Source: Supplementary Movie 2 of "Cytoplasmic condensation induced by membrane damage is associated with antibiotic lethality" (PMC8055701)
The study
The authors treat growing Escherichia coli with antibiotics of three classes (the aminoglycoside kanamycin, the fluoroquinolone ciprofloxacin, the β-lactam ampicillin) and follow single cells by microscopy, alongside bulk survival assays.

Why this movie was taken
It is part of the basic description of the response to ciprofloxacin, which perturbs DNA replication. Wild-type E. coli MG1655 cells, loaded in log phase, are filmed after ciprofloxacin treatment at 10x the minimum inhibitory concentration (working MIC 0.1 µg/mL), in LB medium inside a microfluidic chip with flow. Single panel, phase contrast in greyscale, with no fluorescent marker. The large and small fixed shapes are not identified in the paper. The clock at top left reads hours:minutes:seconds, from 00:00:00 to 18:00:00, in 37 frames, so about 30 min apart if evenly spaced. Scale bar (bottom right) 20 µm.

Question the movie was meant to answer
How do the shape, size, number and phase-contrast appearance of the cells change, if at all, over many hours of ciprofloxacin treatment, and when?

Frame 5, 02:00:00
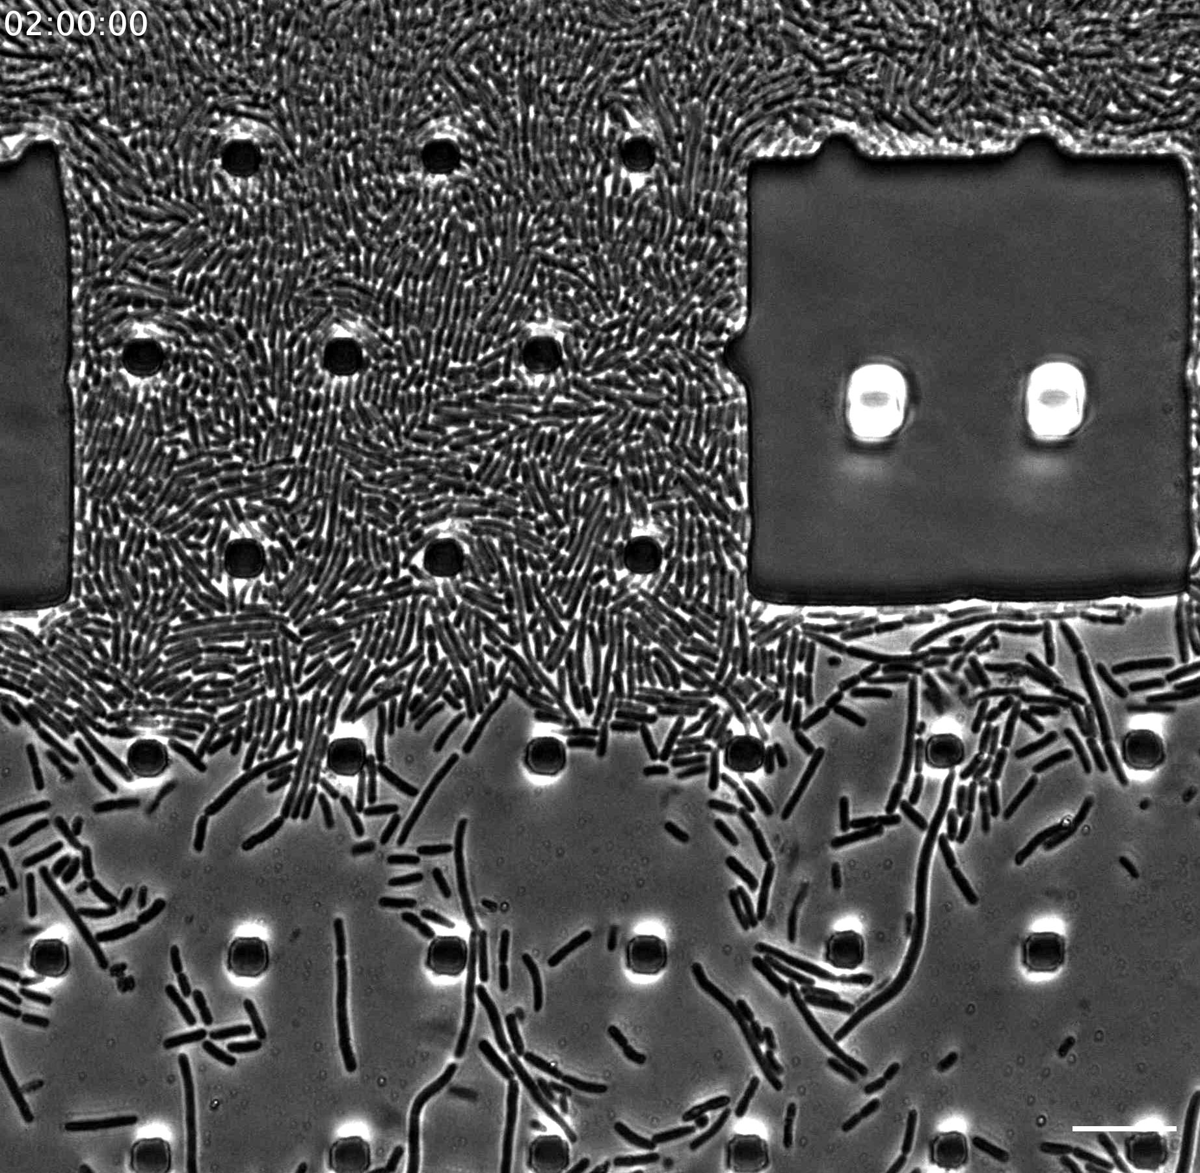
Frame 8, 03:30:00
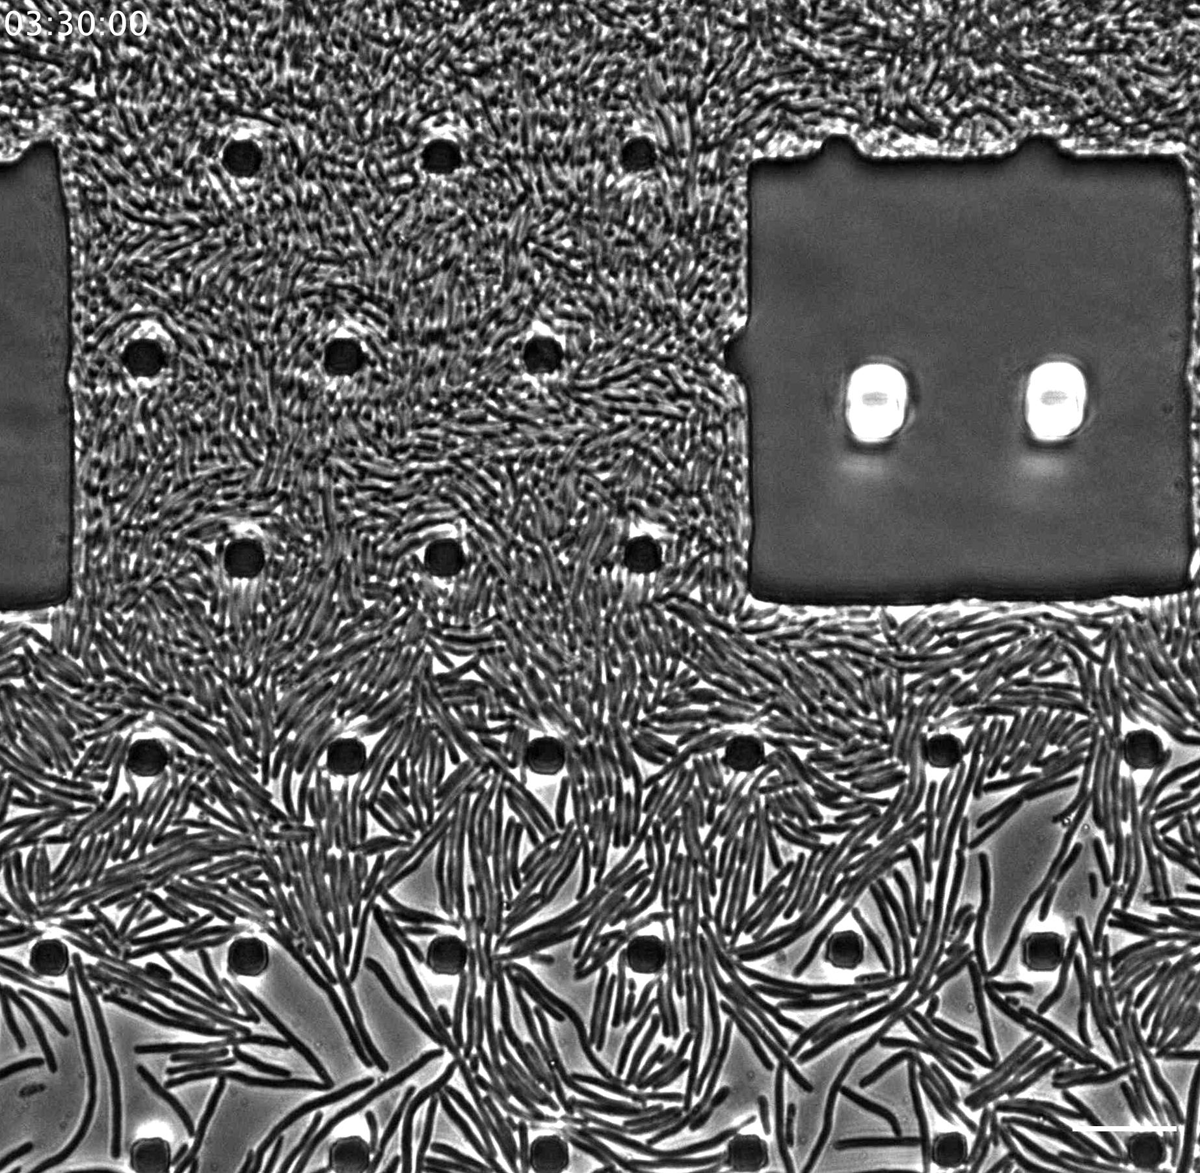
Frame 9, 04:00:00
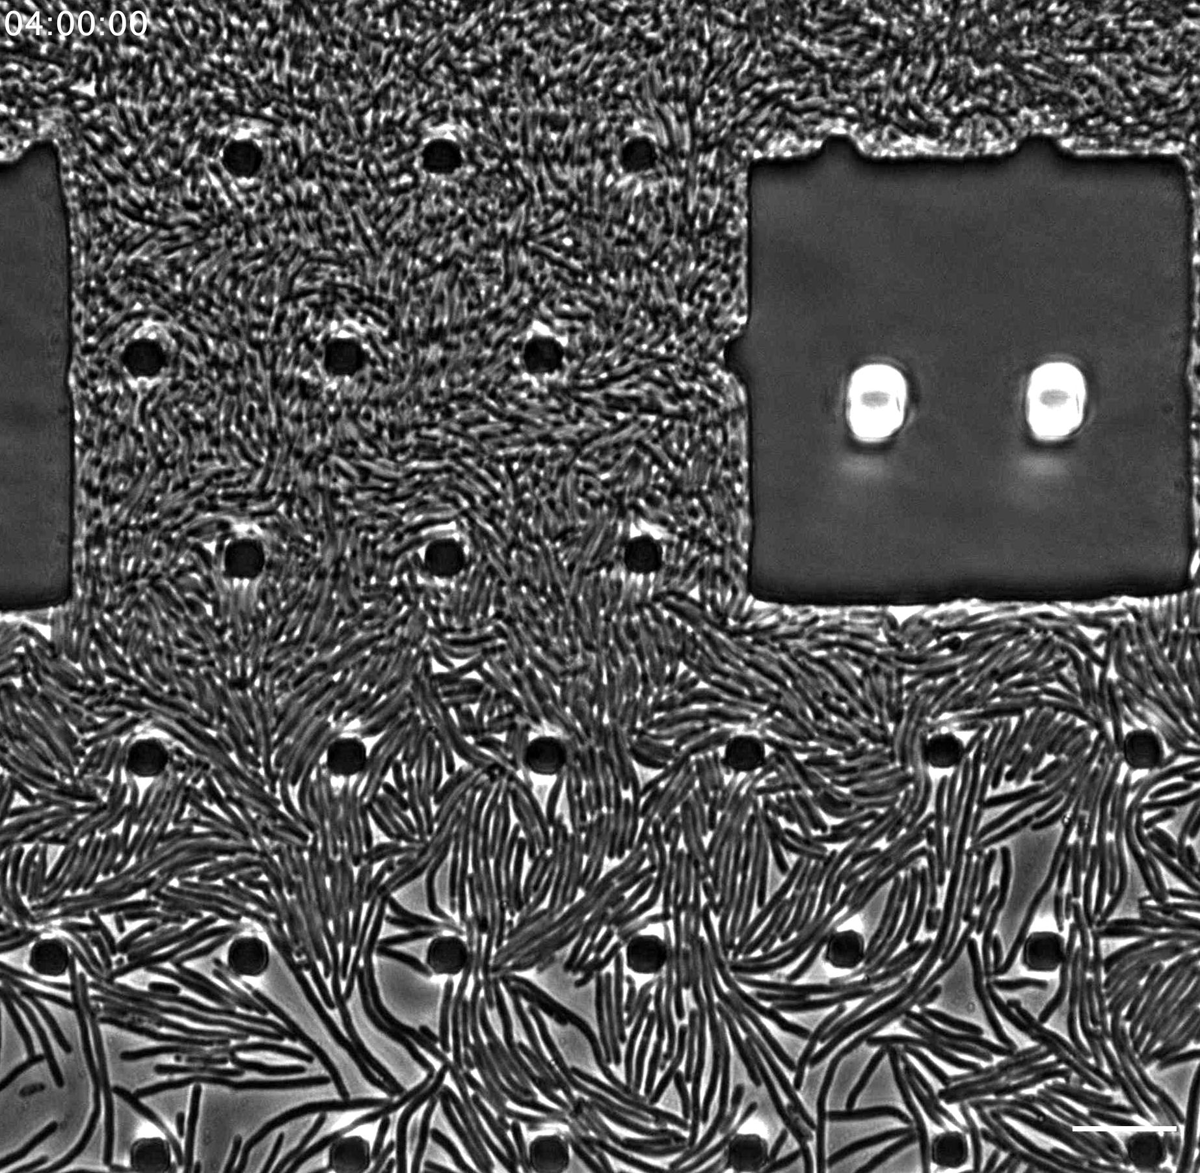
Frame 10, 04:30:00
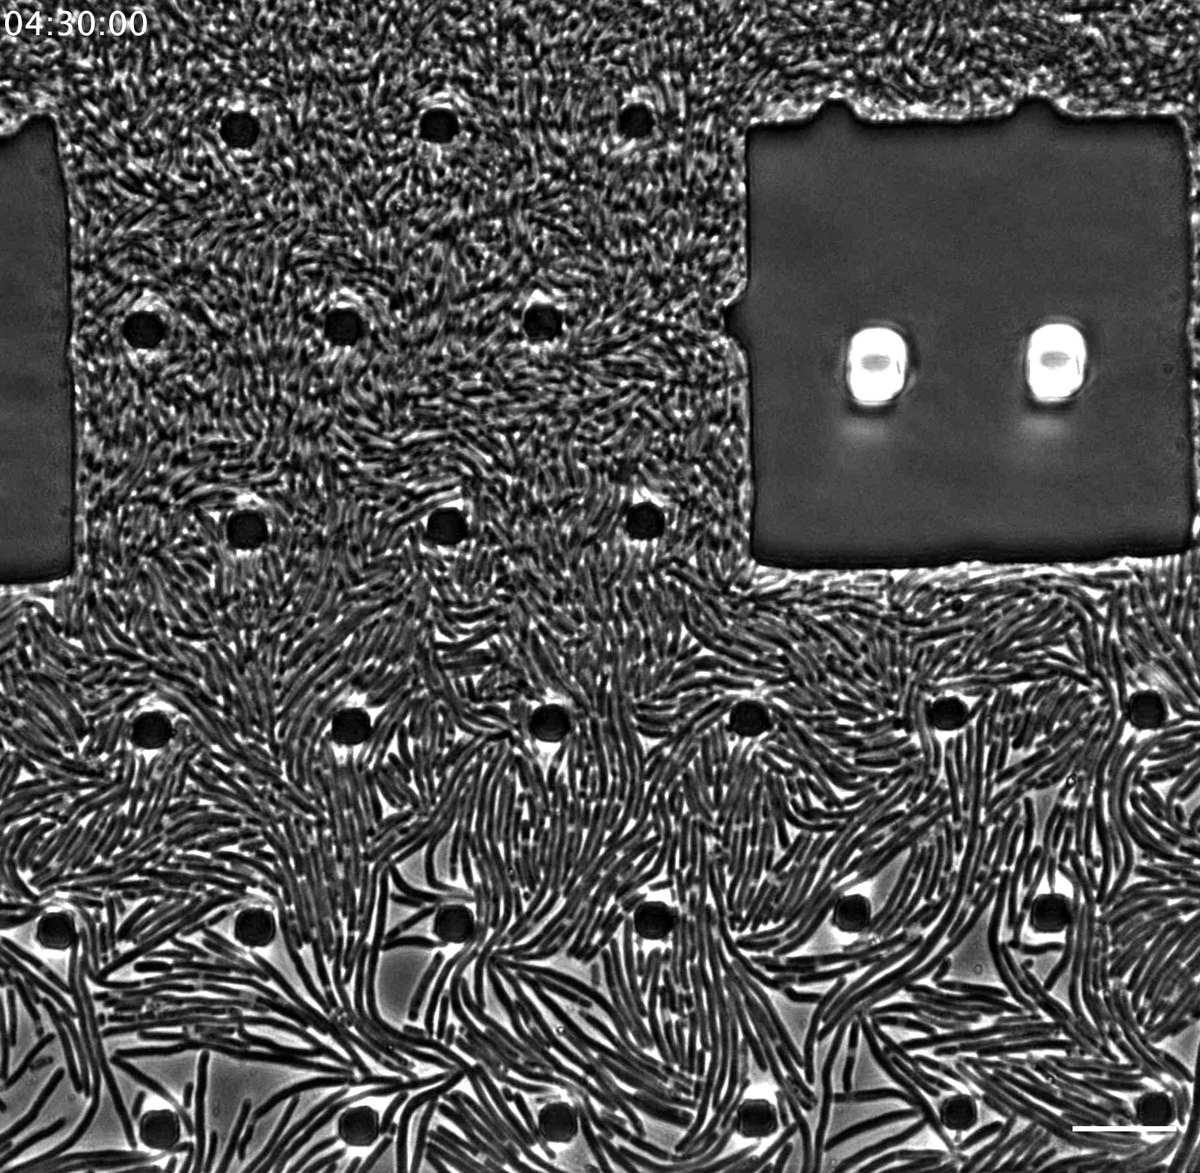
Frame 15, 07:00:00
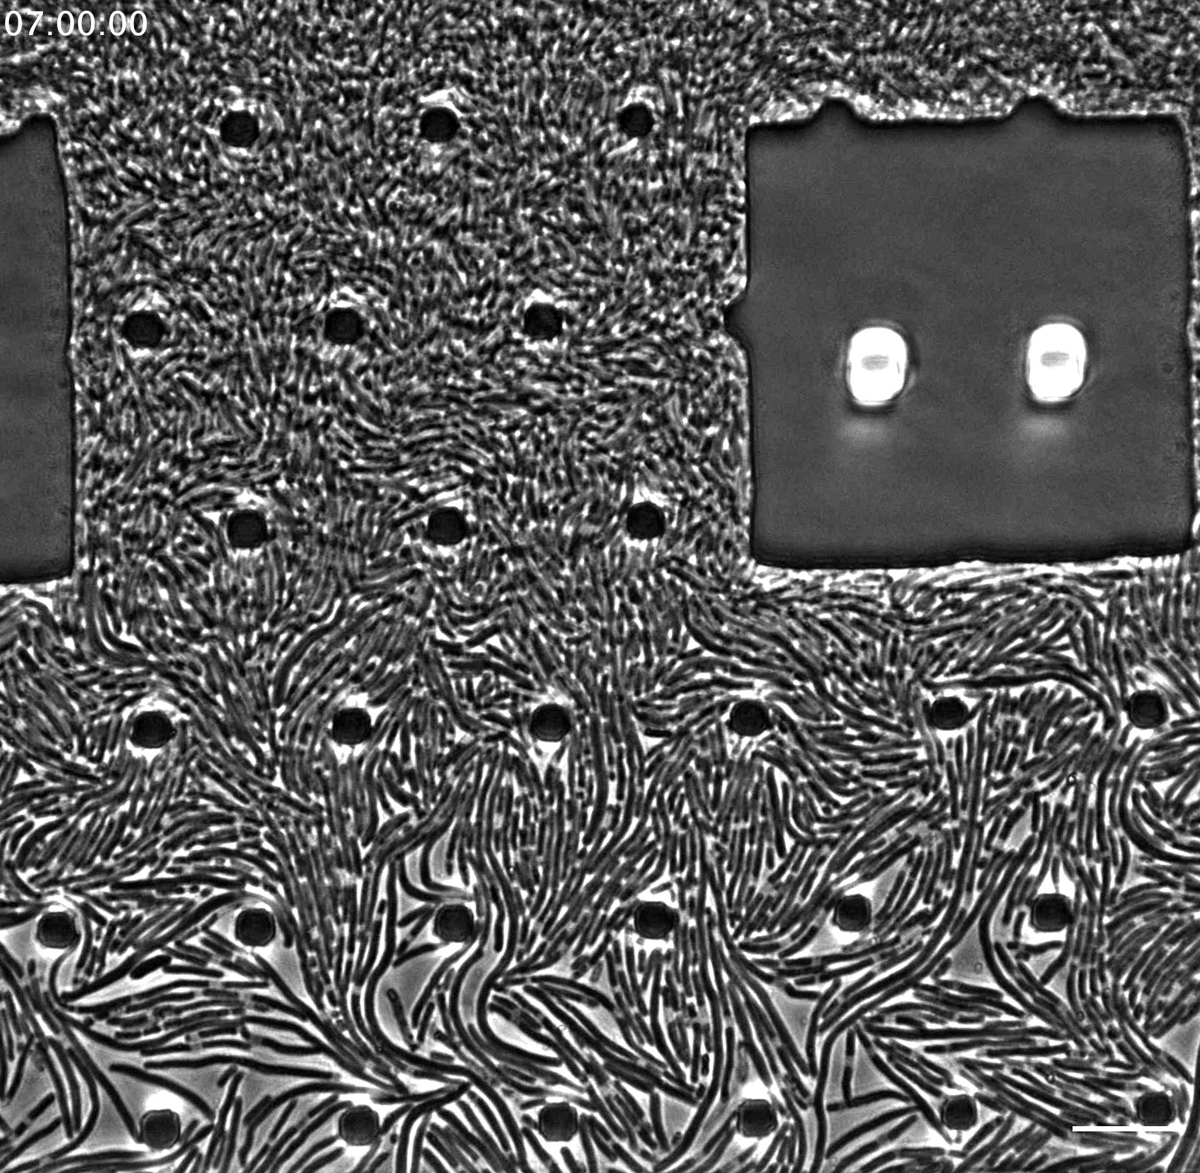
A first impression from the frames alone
Near-synchronous onset of pale cytoplasmic breaks, coinciding with a chip displacement. Seen: long cells are dark from end to end at 04:00. By 04:30 many carry flat-edged pale stretches as wide as the cell, about four times as common by my notes, and most of the later increase falls before 06:00. Independent DNA-damage clocks in cells of different length and age should give staggered onsets, so one shared half hour is unexpected. Posts, blocks and cells also shift by about 6 µm with slight rotation in that interval. Inference: either a common environmental step (flow, pressure, osmolarity, temperature or oxygen) triggered retraction in drug-sensitised cells, or the population crossed a shared physiological threshold. This matters because the cytoplasmic breakup might not be a pure endpoint of ciprofloxacin.

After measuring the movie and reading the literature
Drug-timed cytoplasm breaks happen to coincide with chip slip
In one movie of ciprofloxacin-treated bacteria the cell contents began breaking into dark and pale pieces in the same half hour that the chip slipped, but the source paper plots this break-up at about four to six hours anyway, so the slip is probably, though not provably, a coincidence.

Not testable from these files: whether the slip came before or after the breaks, and whether flow or temperature changed. The cause is therefore untested, and what follows concerns one movie.

Ciprofloxacin stops these bacteria dividing while they go on growing into filaments. Hours later the cytoplasm pulls away and breaks into dark segments with pale gaps. The first reader saw this begin in the half hour in which the chip moved, and asked whether the move was the trigger.

The observation holds. Between 04:00 and 04:30, 21 of 21 posts shift together by 5-8 µm with a 0.67 degree rotation and no scale change, the only such step in 36 intervals. After correcting for it, the break index in the lower field goes 12, 11, then 44, 68, 80 and stays near 80, rising in 3 of 3 thirds of the width. The size of the step depends on the method: 4.0x at the main threshold, 2.4x at a looser one, less in the rows above, and slight with a cruder detector. Movement falls from 7.7 to 1.4 px, having already fallen from 18.9.

A causal role for the slip does not follow. About half of the rise comes in the following hour. The paper plots the condensed fraction rising from 0.1-0.2 at 4 h to about 0.5 at 5 h and 0.7 at 6 h, in two fields of 255 and 140 cells, and shows elongation ending at condensation. In Movie 3, at 100x, the index rises over roughly an hour without any chip step, though numbers are small. In Movie 9, a 250 mM downshift was followed by no clear rise over about half an hour, as the text leads one to expect.

Some results point the other way. The published curve is hourly, has wide error bars at 5 h, and may include this movie. Movie 7, without a slip, shows gradual and staggered breaks by eye, although glutathione was present. Movie 9 is another strain, already condensing. Cooling, a flow stop and an osmotic upshift were not tested.

That cells given the same dose together may fail within an hour or two of one another is inference. I keep drug-timed condensation with an incidental slip at about 80%, and a sharpening by the disturbance at about 10%. The biology is plotted in the source paper; the slip is not mentioned in the parts I read, and its supplementary figures were not opened.

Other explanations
R1. A handling, flow or temperature event that also moved the plate advanced or sharpened onset in already damaged cells (about 12%). For: exact coincidence, 3 of 3 thirds at once, movement nearly stops in the next interval, staggered Movie 7. Against: Fig. 1d timing, rise continuing for an hour, Movie 3. Cooling, flow stop and osmotic upshift untested.
R2. The broken look is a focus or alignment artefact of the move (about 3%). Against: sharp edges, breaks persist, index keeps rising in still frames.
R3. Mechanical stress from chip deformation (about 2%). Against: scale 1.0000, rigid motion; height change not measured.
R4. A hidden gap or splice (about 3%). The clock gives 30 min and the scene can be matched across it, not formally excluded.
A shared physiological threshold is compatible with the best reading and not separable from it.

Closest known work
Nearest: PMC8055701 (source, opened in passages): same phenomenon, drug, dose and time course (Fig. 1d). Left over here: only the coincidence with one plate slip and the finer 30 min shape in one movie, neither of which establishes new biology. PMC9927147 (opened by keyword passages): stationary-phase E. coli under ciprofloxacin in microfluidics, growth arrest within 2 h above MIC, membrane disruption; no handling trigger in the passages read. PMC10410211 and PMC10896071: seen as search results only, not opened. Four searches showed no paper on a handling step triggering condensation; the search covers titles and abstracts only.

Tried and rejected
Hessian saddle detector: unspecific, only a weak step. First full-frame matched filter returned no output; rerun on the lower field. One empty call (8). Matched filter on Movie 7 missed breaks visible in a check, so its counts were discarded; it was tuned to Movie 2 and was not checked by overlay in Movies 3 and 9, so those counts rest partly on the visual sheets. Phase correlation on the bright-post crop gave a spurious 0 px; post tracking replaced it. Individual filaments were not traced across frames 9-10 because bundles rearrange too much.

